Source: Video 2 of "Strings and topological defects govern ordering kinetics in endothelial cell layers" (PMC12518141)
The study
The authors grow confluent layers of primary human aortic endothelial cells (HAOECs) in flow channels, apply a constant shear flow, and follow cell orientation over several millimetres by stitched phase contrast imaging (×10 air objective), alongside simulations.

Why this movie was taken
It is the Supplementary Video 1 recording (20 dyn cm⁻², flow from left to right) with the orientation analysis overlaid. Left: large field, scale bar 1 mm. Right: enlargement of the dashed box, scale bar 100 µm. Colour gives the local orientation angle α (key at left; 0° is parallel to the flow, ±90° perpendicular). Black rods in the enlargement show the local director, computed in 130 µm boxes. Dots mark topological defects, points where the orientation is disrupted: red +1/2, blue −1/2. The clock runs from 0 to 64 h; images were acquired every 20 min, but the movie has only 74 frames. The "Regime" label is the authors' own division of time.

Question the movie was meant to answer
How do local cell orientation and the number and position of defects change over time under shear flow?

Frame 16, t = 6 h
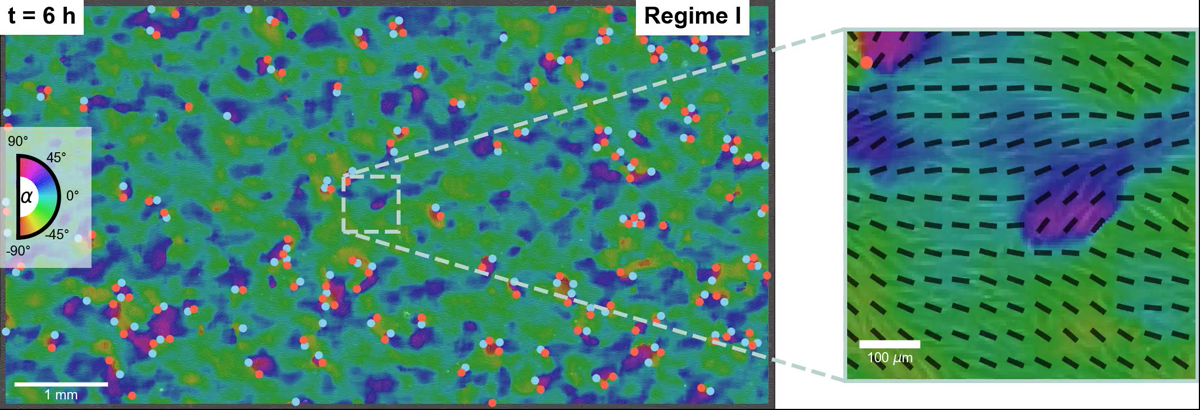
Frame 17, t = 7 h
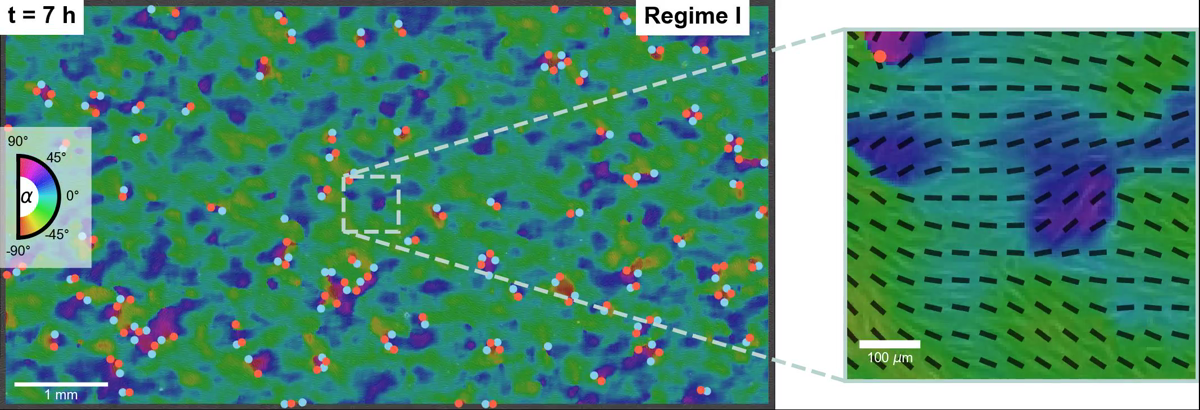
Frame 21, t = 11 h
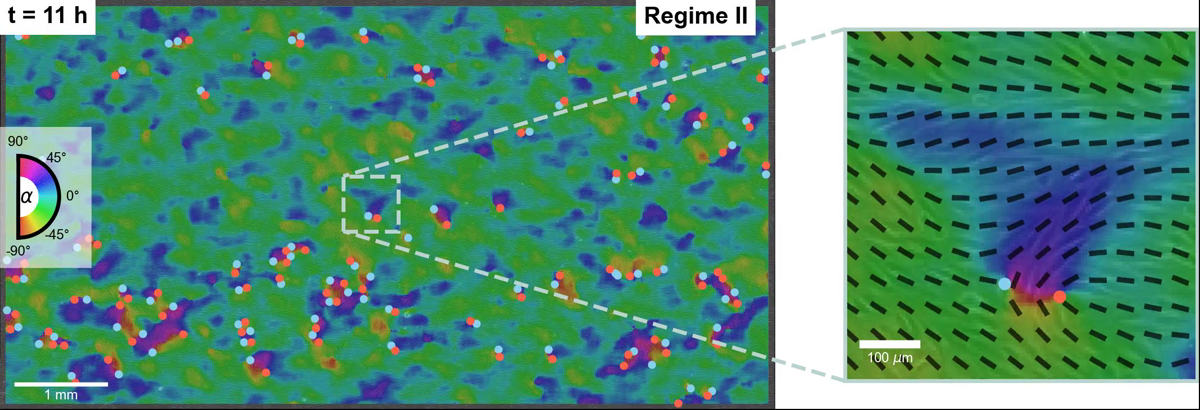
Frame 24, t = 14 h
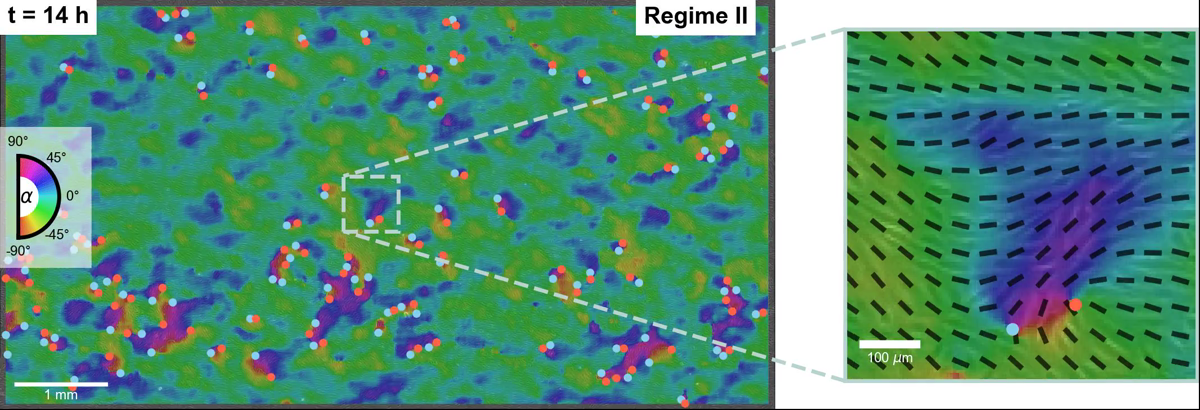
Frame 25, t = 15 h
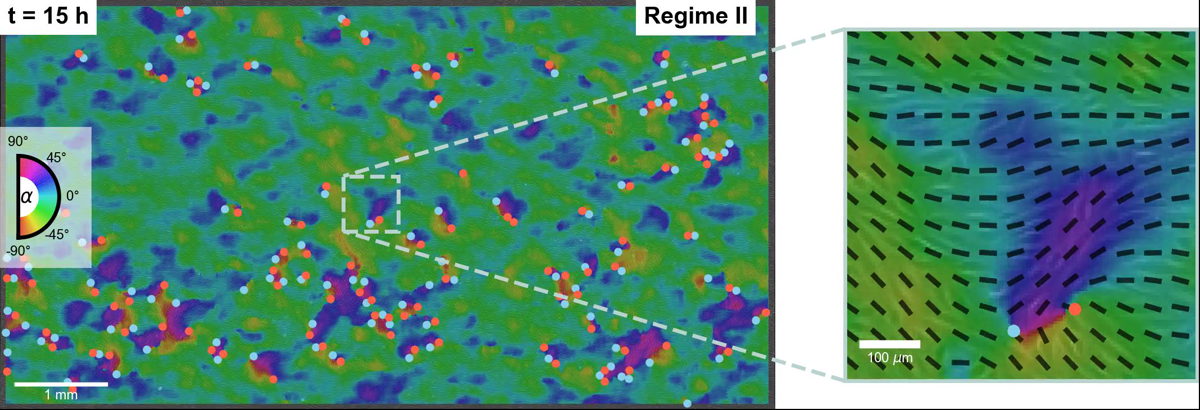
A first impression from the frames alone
The endothelial sheet breaks mirror symmetry: the majority leans to the negative side of the flow axis for over 50 h. Seen: negative tilt is already creeping in by 6 h, covers more than half the layer by about 9 h, is largest near 28 h (about -15° on average, from the notes) and remains at 64 h (about -7°). Established: a straight shear flow defines an axis and a direction but no preferred side, and endothelial cells show handedness on some micropatterns. Inference: the shared tilt reflects cell handedness amplified by neighbour coupling, a small flow or camera misalignment, or seeding bias. A fixed misalignment alone would not explain a tilt that grows and then halves under constant flow.

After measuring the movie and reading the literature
Flow-aligned vessel cells mostly lean one way
In one filmed sheet of human artery cells under steady flow, about three quarters of the area leans to the same side of the flow direction for some 50 hours, but the paper already plots this, and which side wins differs between its repeat channels.

What could not be tested comes first: the channel wall is not visible, there is one filmed channel, and nothing here perturbs the cells or reverses the flow. The cause of the lean is therefore open.

Endothelial cells under a straight flow should have no preferred side. In this channel (1 of 1 filmed) they have one. Reading colours back into angles, checked against drawn rods, the layer starts at +4.5°, crosses zero between 1 and 2 h, reaches -9° at 9 h and -15.8° at 28 h, and relaxes to -8° at 64 h. About three quarters of the area is negative from 20 h on. Domain overlay, velocity-movie rods and part of the raw film agree, but are the same recording. One raw window, the enlargement, ends slightly positive.

The rise and halving needs restating. After 12 h the negative share changes only between 0.71 and 0.76; both populations first tilt away from the axis and then close in. The bias is field-wide and too strong for chance summing of patches; a simulation without spin stays near balance.

A fixed misalignment alone does not explain this. Indirect estimates place the axis within about 3° of horizontal, but they disagree in sign, early drift points along the lean, and a fixed -8° offset fits the last time point. A small offset or oblique flow could still have seeded the side. Seeding orientation is unlikely, since the layer starts on the other side.

Fixed cell handedness is doubtful. The authors' shares show a dominant side in 6 of 6 high-density channels, 4 positive and 2 negative, like coin tossing; adding two monotonic channels gives 6:2, so a weak bias remains possible, and a third monotonic channel stays near balance. Panel g appears to be this movie. The text says that one domain dominates, that the side varies, that mirror symmetry is broken, and proposes a self-generated torque. That torque is introduced to match the effect. In most other channels dominance grows late, which a small offset with tightening alignment would also produce (my inference) and which limits the near-constant share to this channel.

The nearest paper is the source itself. Endothelial cells on adhesive patterns lean with a consistent sign (opened; checks, abstracts only), unlike here. Fig. 4 and Extended Data Figs 2, 6, 7 and 9 were not opened.

Verdict: observation confirmed with corrected timing, and already reported and plotted. Left over is the lean in degrees and its rough scaling with disorder in one channel. Registering angles to the walls in the existing replicates would decide most.

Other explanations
1) Fixed misalignment as the whole cause: unlikely here (0.1). It cannot take +4.5° to -15.8° and back to -8°. Axis estimates: mean against spread from 30 h gives about +2° (1.2 to 2.3° by start time); an exponential fit a plateau of -2.5 ± 1.0°; the 2-14 h cell-motion axis -2.4 ± 0.6° (downstream arrows alone -3.0°, upstream alone +1.8°). All indirect and disagreeing in sign. A fixed -8° offset fails at 28, 40 and 50 h but does fit 64 h (0.74 against 0.74).
2) Small offset or oblique flow as a seed that the disordering phase amplifies: open (0.35). Signs would vary with mounting; late rise to 0.7-0.85 in channels a, b, e, f, h, i also fits.
3) Fixed intrinsic handedness of these cells: unlikely (0.1). 4:2 is coin-like (two-sided binomial p = 0.69); adding the 2 monotonic channels gives 6:2, p = 0.29, so a weak bias is not excluded.
4) Seeding orientation: unlikely (0.1); the starting majority is on the other side, though early blocks are weakly correlated with later ones (r = 0.16-0.36).
5) Colour or overlay artefact: excluded for this channel.
6) Chance coarsening of independent patches: disfavoured.

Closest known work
PMC12518141 (source, opened): nearest; same recording, same asymmetry, nine channels and a proposed cause. Left as new: only the signed mean in degrees and its scaling with spread in one channel. PMC9585451 (opened in passages): brain endothelial cells on adhesive lines lean negative, strongest at 100 µm, and it tabulates negative bias for HUVECs on rings; same readout, but pattern edges instead of flow and a consistent sign. PMC9165505 (opened for keywords only): endothelial layers parallel or perpendicular to flow; passages found give no signed tilt. Abstracts only: PMC6527183 (rightward bias on rings), PMC10881055 (right-handed helical endothelial tubes).

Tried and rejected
Second Movie 1 region: dashed line dominates. Enlargement as proxy for the sheet: ends at +2.1°, and has almost no coherent direction at 24-28 h. Mean drift after 16 h as a flow axis: small and of scattered direction; before that -8 to -21°, confounded with cell orientation. Fixed -8° offset as full account: predicts 0.63, 0.66, 0.70 at 28, 40, 50 h against 0.75, 0.76, 0.75 measured, but fits 64 h.

